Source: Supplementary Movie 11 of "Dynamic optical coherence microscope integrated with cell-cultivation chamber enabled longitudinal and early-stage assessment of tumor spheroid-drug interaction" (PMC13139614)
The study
The authors place a small cell-cultivation chamber (37 °C, 5% CO2) under a dynamic optical coherence tomography (DOCT) microscope and repeatedly image living, unlabelled spheroids of human breast cancer cells (MCF-7) exposed to doxorubicin, tamoxifen or paclitaxel (PTX) at several concentrations.

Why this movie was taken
It is one of a set with untreated, 0.1, 1 and 10 µM PTX spheroids. One five-day-old spheroid in a flat-bottom well is shown in 1 µM PTX as a cut-away 3D rendering, so the cut face exposes its interior. Left: LIV, the variance over time of the OCT signal. Right: OCDS, how fast the signal decorrelates. In both, green means high and red low signal fluctuation (intracellular motion); no dye is used. The static well bottom gives low LIV. Volumes were taken every 4 h; the printed clock runs from 0 to 100 h, with 0 h being 2 h after drug addition. The scanned field is 1 × 1 mm; there is no scale bar.

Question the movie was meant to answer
Do the size, shape and LIV and OCDS patterns of the spheroid change during PTX treatment, and if so when and where?

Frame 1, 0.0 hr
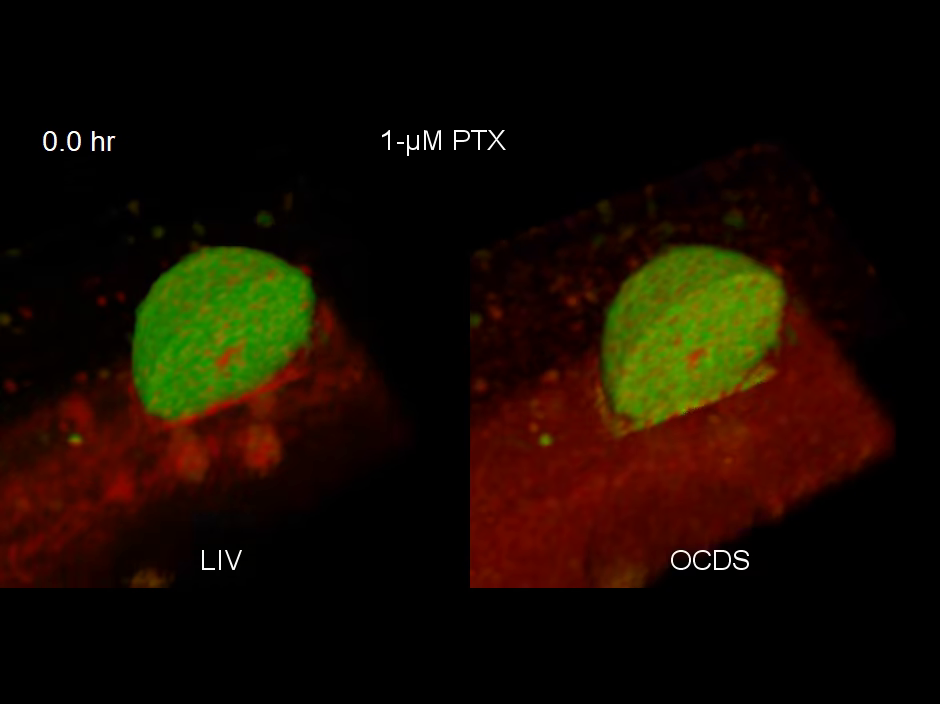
This MCF-7 spheroid is a packed ball of breast cancer cells held together by E-cadherin junctions and fed only by diffusion from the medium, so in spheroids generally the outer cells divide most while the core runs short of oxygen and nutrients. Organelle and vesicle traffic, cytoskeletal turnover and membrane movement, much of it ATP-driven, make the scattered light fluctuate; LIV reports how strongly and OCDS how quickly, though neither identifies which structure moves. Paclitaxel binds β-tubulin and stabilises microtubules, which in other work stalls dividing cells in mitosis and disturbs microtubule-based transport. Cells should therefore be hit as they enter division, probably over a day or more, and the drug must also penetrate the tissue.

Two hours after drug addition, the spheroid still looks compact and active: its outline is smooth and rounded, and high LIV and OCDS extend from rim to interior across the cut face. Fine low-activity speckles are scattered through it, and one small patch deep inside is low in both measures, perhaps a few quiescent or dying cells in the poorly supplied core. This patch may well predate the drug. The small bodies around the spheroid are probably loose cells or fragments. With little visible damage, this is the baseline for later changes.

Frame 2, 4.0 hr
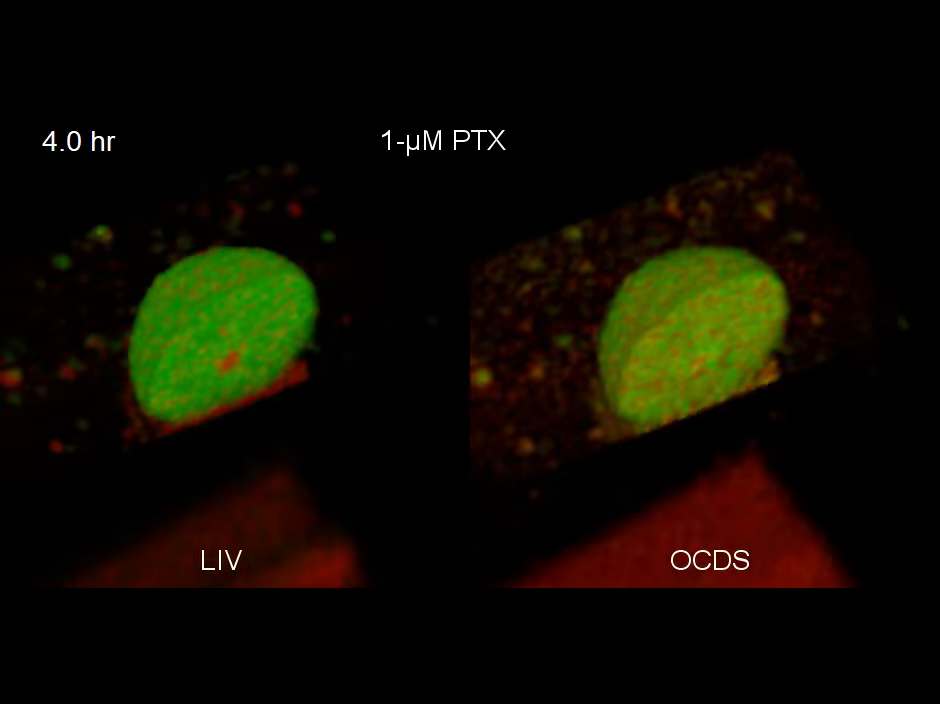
After about six hours in paclitaxel, the spheroid has kept its architecture and most of its intracellular motion. Its outline is still smooth and compact at much the same size, so cell-cell adhesion appears to be holding, and LIV stays high from rim to interior. This fits a drug that mainly catches cells entering mitosis: MCF-7 cells typically take a day or more per cycle, so probably only a minority have reached division so far. Interphase microtubules may already be stabilised, but no clear loss of motion shows it.

The small low-LIV patch deep inside persists in nearly the same place, which favours a lasting cluster of quiet or dying cells over chance speckle. It is fainter in OCDS, and the cut face reads slightly lower in OCDS overall; one interval cannot separate slower motion from a slightly different section or measurement variation. The altered well floor reflects how the volume was captured or cropped, not tissue loss.

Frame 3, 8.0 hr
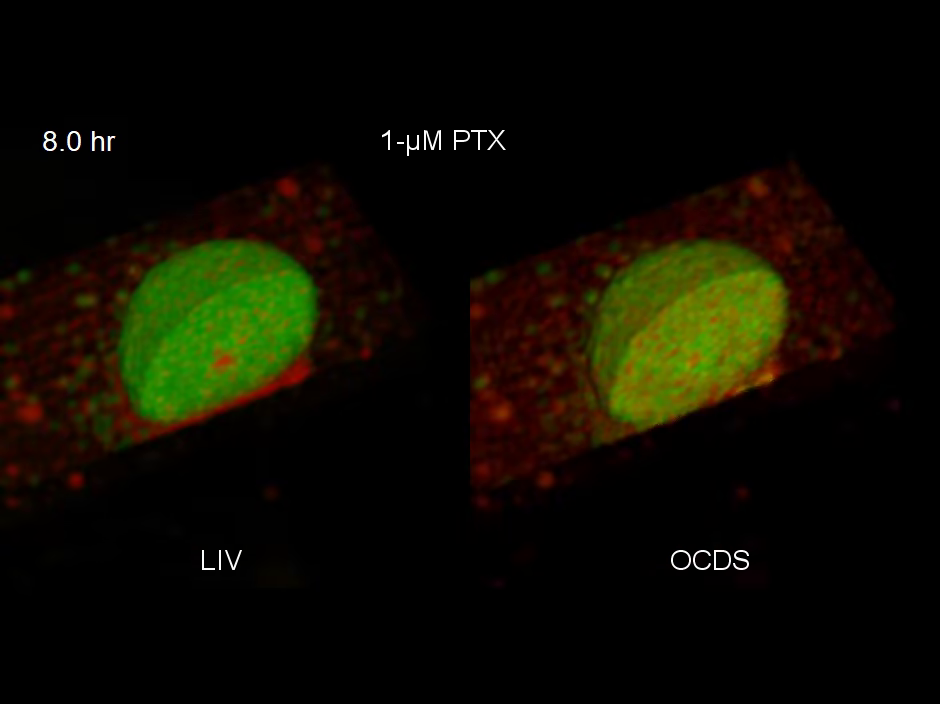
About ten hours into paclitaxel, the spheroid is still holding together as one compact, smooth-edged ball, with no sign of shedding or collapse, and it has probably begun to enlarge: the cut face is about 7% longer than at 0 h. An untreated spheroid in the same study also enlarges as its culture ages, so division is probably continuing. LIV remains high from rim to interior, so most cells keep strong intracellular motion. The quiet patch deep inside persists in LIV at nearly the same place and size, with only a weak OCDS counterpart. A third sighting supports a stable group of quiet or dying cells rather than a growing dead core.

OCDS across the cut face again looks slightly lower and more speckled, mainly away from the middle, while LIV has barely moved. If this continues, it could mean that motion is slowing before its strength falls, as stabilised microtubules might do by hampering organelle transport. The shift is still small enough to come from a slightly different section or measurement variation. Any mitotically arrested cells are probably still too few to alter the spheroid's shape.

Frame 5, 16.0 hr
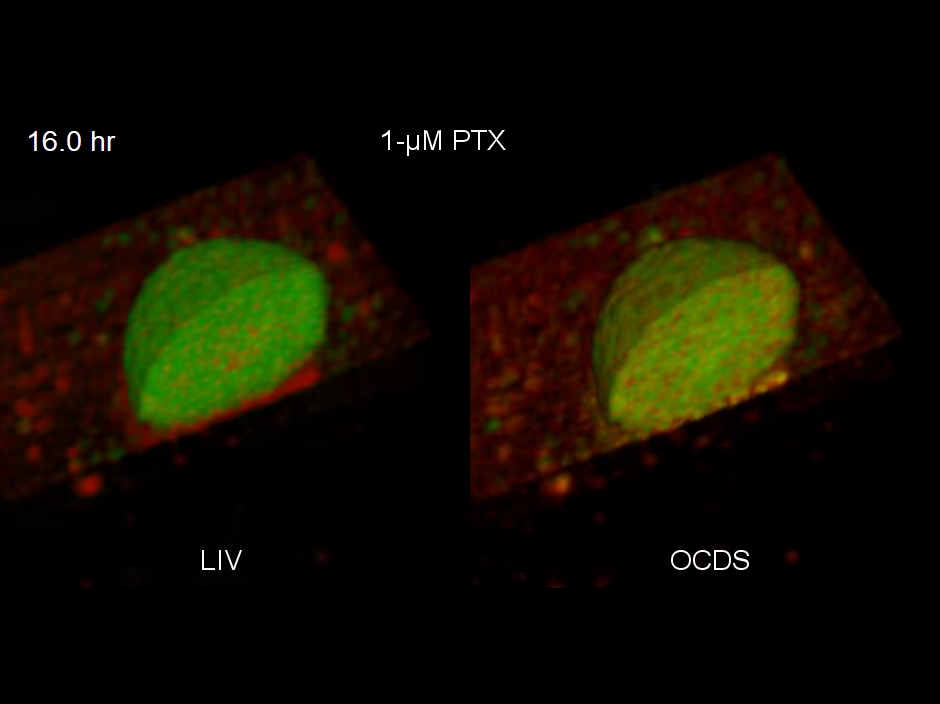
Eighteen hours into paclitaxel, the spheroid is still one compact, smooth-edged ball, and it is growing: its cut face is now about 13% longer than at 0 h. Adhesion is holding and any cell loss is smaller than the gain. An untreated spheroid in the same study also grows, so division has probably not yet been stopped in most cells. LIV stays high from rim to interior, meaning most cells keep strong intracellular motion.

Deep inside, the quiet patch was still recognisable at 12 h but has now broken up into scattered low-LIV speckles around the middle of the cut face. Its cells may have shifted, or dying cells may have been cleared or dispersed, but the section may equally now pass beside them. This weakens my earlier reading of a stable cluster, and shows no dead core expanding.

OCDS has kept falling toward the margin since 8 h, while the middle has hardly changed. Motion therefore seems to be slowing gradually in the outer tissue, where the drug arrives first and division is usually most active. Some cells have probably met mitotic arrest by now, but rounded, arrested cells cannot be identified here.

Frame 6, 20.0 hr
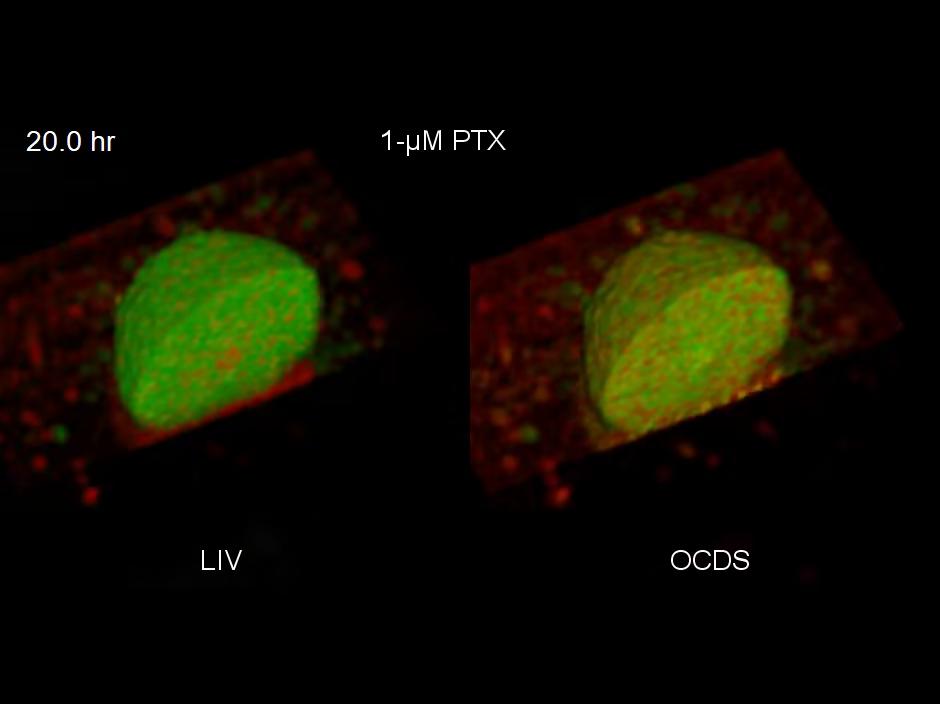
Twenty-two hours after paclitaxel was added, the spheroid remains one cohesive, slowly enlarging ball, its cut face about 14% longer than at 0 h, and high LIV across most of that face shows that most cells keep strong intracellular motion. The small quiet patch is back deep inside, close to where it lay before. The break-up I described at 16 h was therefore probably a slightly different section or measurement variation, not clearance or dispersal of its cells. The patch is no larger, so a dead core is still not spreading.

OCDS stays highest around the middle and is lower toward the margin, continuing a gradual outer decline. Outer cells usually divide most and meet the drug first, so microtubule stabilisation or scattered mitotic arrest there is a plausible cause. LIV does not share this pattern: it is, if anything, higher near the margin than in the middle, and low-LIV speckles on the outer surface remain as sparse as before. Outer motion may thus be slowing without losing strength, although measurement variation remains possible.

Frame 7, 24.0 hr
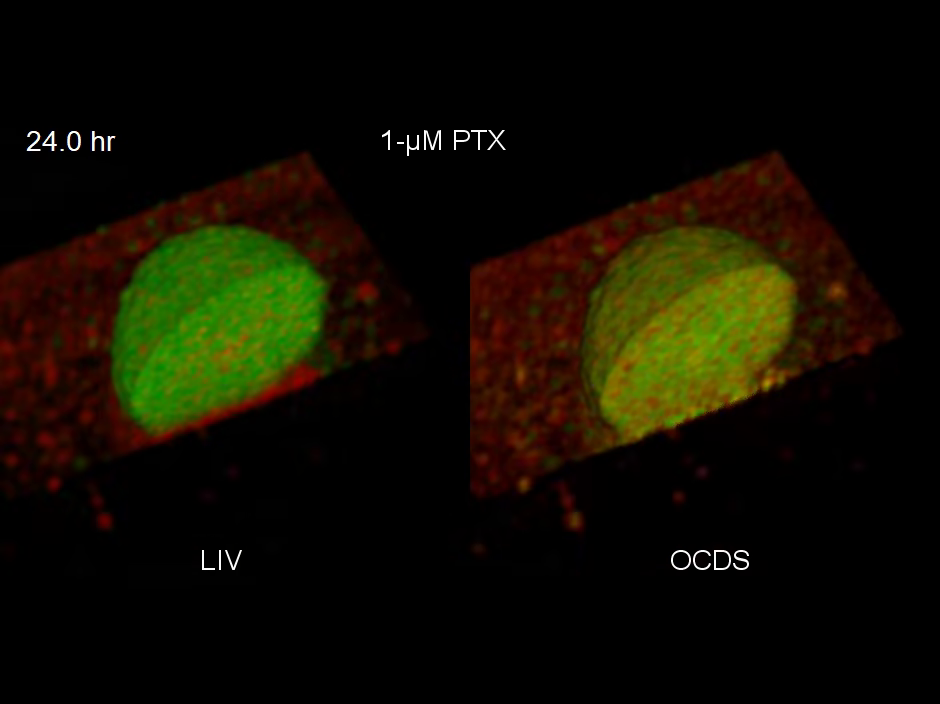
Twenty-six hours into paclitaxel, roughly one MCF-7 cell cycle, the spheroid is still cohesive and has grown further, its cut face about 18% longer than at 0 h, and most of its cells keep strong intracellular motion. LIV remains high across most of the cut face, so any cells lost or stalled are still too few to stop the tissue growing.

The outer surface carries only sparse low-LIV speckles, no more than in the early volumes, so there is no sign yet of outer cells losing strength of motion. Deep inside, the quiet patch is again looser, a cluster of speckles in about the same region. Because it has loosened and re-formed before, this is probably variation in section or measurement rather than dispersal, and no dead core is spreading.

OCDS keeps dropping toward the margin while the middle holds its early level. An untreated spheroid in the same study shows no such difference at this time, so slower motion in the outer tissue is plausibly a drug effect. Stabilised microtubules hampering transport, or cells stalled in mitosis, could both produce it.

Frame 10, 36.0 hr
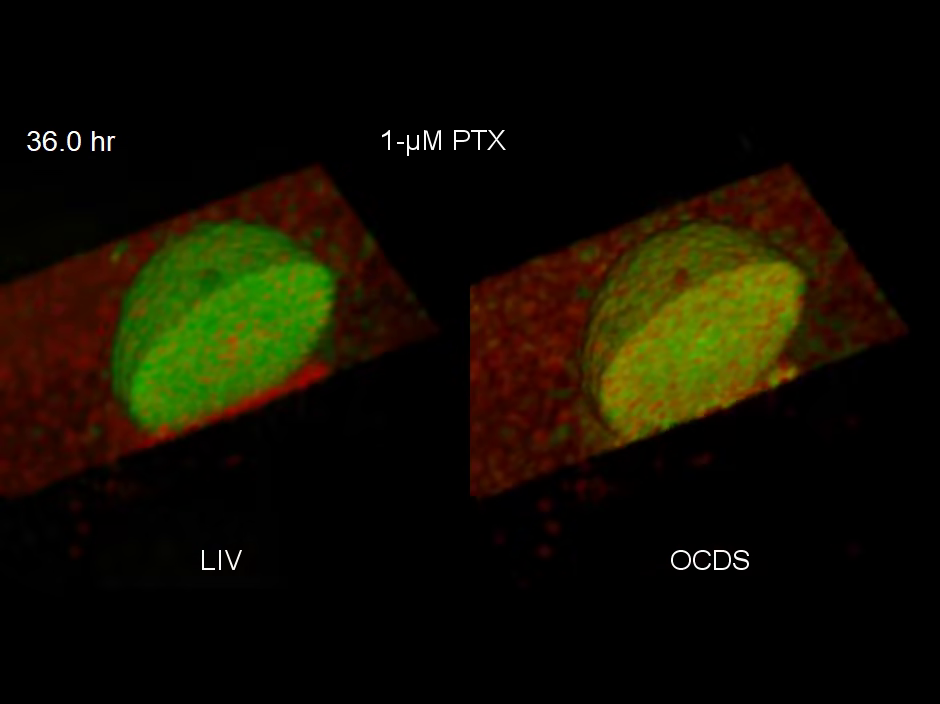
Thirty-eight hours after paclitaxel was added, the spheroid remains one cohesive ball with strong intracellular motion and is still enlarging, its cut face over a fifth longer than at 0 h, but its outer layer shows a small local defect. A pit-like spot on the surface near the cut edge, faint in LIV at 32 h, is now clear, darker in LIV and low in OCDS. A few outer cells there may be dying or detaching after failed mitosis, though a shadow or a quiet cell lodged on the surface could look similar.

Small bodies with some residual motion gathered beside the spheroid at 28 and 32 h and have mostly gone from there. They may be shed cells or fragments, but no cell was seen leaving, and loose debris can drift in.

The deep quiet patch, loose at 24 and 28 h, is distinct again at 32 and 36 h and remains small, so no dead core is spreading. OCDS is clearly lower toward the margin than in the middle, a difference that has grown steadily since about 8 h. An untreated spheroid in the same study shows none at this time, so an outer-layer drug effect is likely.

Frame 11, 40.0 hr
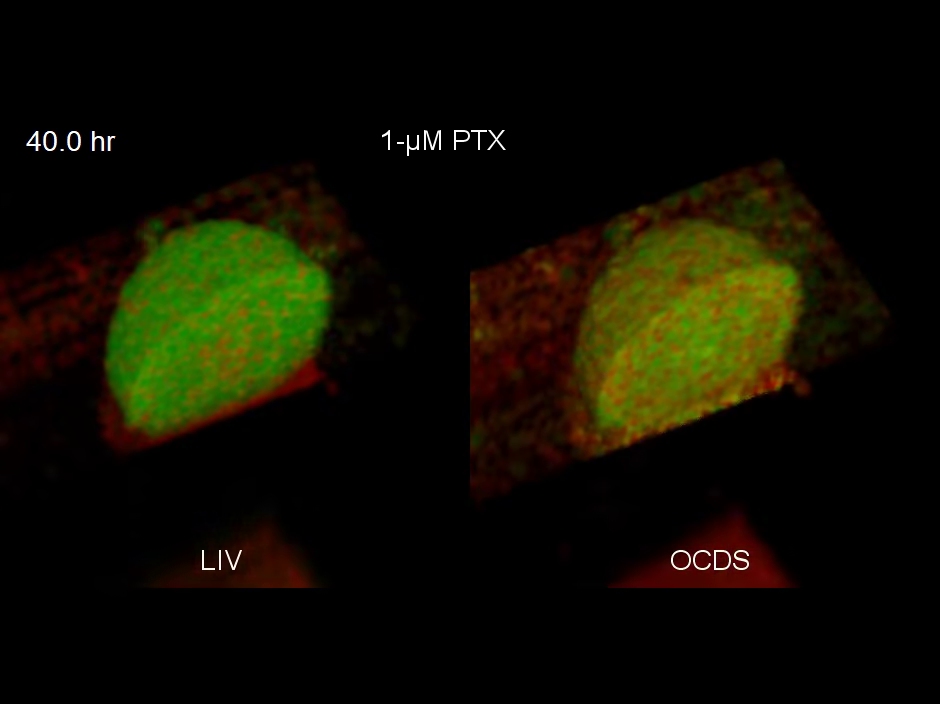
Forty-two hours into paclitaxel, the spheroid is still one cohesive body, clearly larger than at 0 h, and most of its cells keep strong intracellular motion, so there is no sign of widespread death or collapse. Low-LIV speckles are somewhat more numerous across the cut face, with a loose cluster still around the deep quiet patch. OCDS is a patchwork of fast and slow spots, slower toward the margin. Scattered cells may be stalling in mitosis or dying after failed division, but the well floor and surface shading also changed in this volume, so part of the increase may be measurement variation.

The surface pit is now barely discernible, which weakens my 36 h reading of outer cells dying or detaching there; a shadow or a lodged cell is at least as likely. Small bodies with residual motion lie against the upper margin. They could be loosening outer cells or settled debris, and no cell is seen leaving.

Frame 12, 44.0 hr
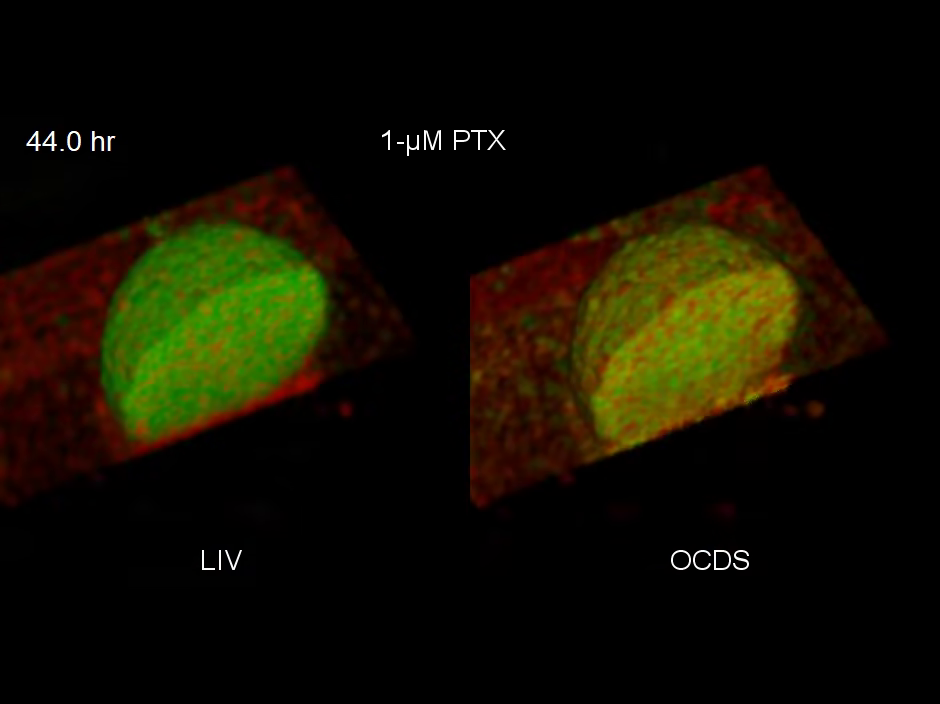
Forty-six hours after paclitaxel was added, the spheroid stays cohesive and strongly motile inside, and its cut face is now nearly a quarter longer than at 0 h. An untreated spheroid in the same study has lengthened by the same fraction over this time, so the drug has not yet visibly checked growth and the enlargement need not be swelling.

The surface, fairly smooth at 40 h, shows fine dents and a small dark notch near the cut edge. Outer cells may be rounding up and loosening from their neighbours, as cells stalled in or slipping out of mitosis can do. However, low-LIV spots on the surface are no more common than at 40 h, and surface shading and the well floor changed in this volume, so rendering could exaggerate the texture; it needs to persist.

Inside, low-LIV speckles are spread across the cut face rather than clustered around the deep quiet patch, so no dead core is spreading. OCDS remains distinctly lower toward the margin than in the middle. The small motile bodies at the upper margin remain, now fewer or less distinct, and still give no evidence of shedding.

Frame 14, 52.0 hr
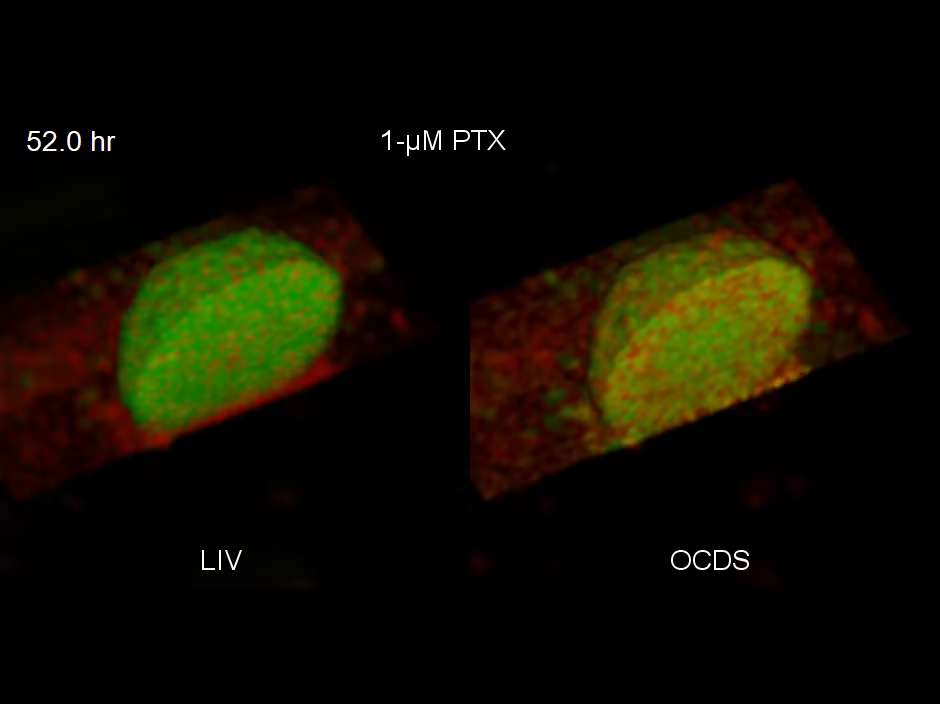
Fifty-four hours into paclitaxel, the outer layer is uneven, while the spheroid stays cohesive and strongly motile inside. The roughness noted at 44 h persisted at 48 h, and the margin now looks slightly angular. Low-LIV spots on the surface are coarser and cover about a tenth of it, against a few per cent up to 44 h. LIV near the margin of the cut face has also dropped to the level of the middle, having been higher until now. This strengthens the case that some outer cells are rounding up, stalling or dying after abnormal mitosis, though none can be identified individually.

The body looks shallower behind the cut face, but the visible well floor has narrowed too and the face keeps nearly the same width, so a shifted section or scan volume is likelier than shrinkage.

OCDS still contrasts a faster middle with a slower, speckled margin, as it has increasingly since the first day; outer motion is now lower in both speed and strength. The loose low-LIV cluster deep inside remains small. Small motile bodies lie beside the spheroid's base; they could be loosened cells or drifting debris, since no detachment is seen.

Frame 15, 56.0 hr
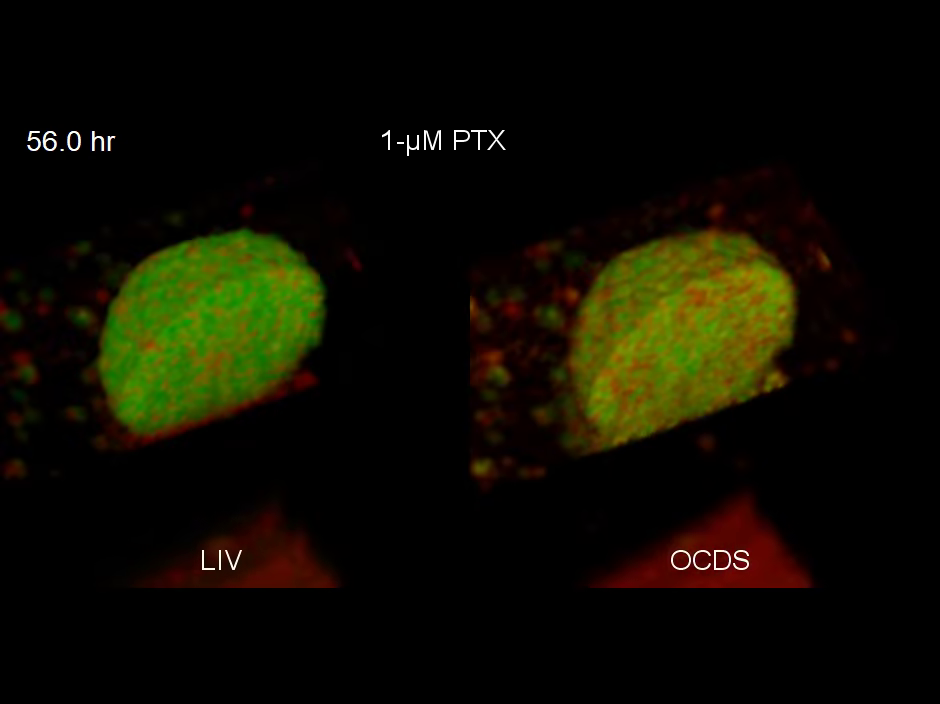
Fifty-eight hours into paclitaxel, the spheroid is still a cohesive body with strong intracellular motion, about as long as at 44 h, but many small bodies are now visible around it. Several keep moderate or high LIV and OCDS, as living cells or active fragments would. They may be outer cells that loosened after failed mitosis. However, the well floor has largely dropped out of this volume beneath them, so bodies already there may simply have been unmasked, and this is not evidence of a burst of shedding.

The outer layer remains granular, with a slightly bumpy margin and low-LIV spots over more of its surface than at 52 h, so its unevenness now spans several volumes, consistent with scattered cells being arrested or dying. The body again looks deeper behind the cut face, which supports the view that its apparent shallowness at 52 h was not shrinkage.

OCDS still reads faster in the middle than near the margin, although low-OCDS speckles reach further inward, so the contrast is weaker than at 52 h. LIV shows no expanding dead core.

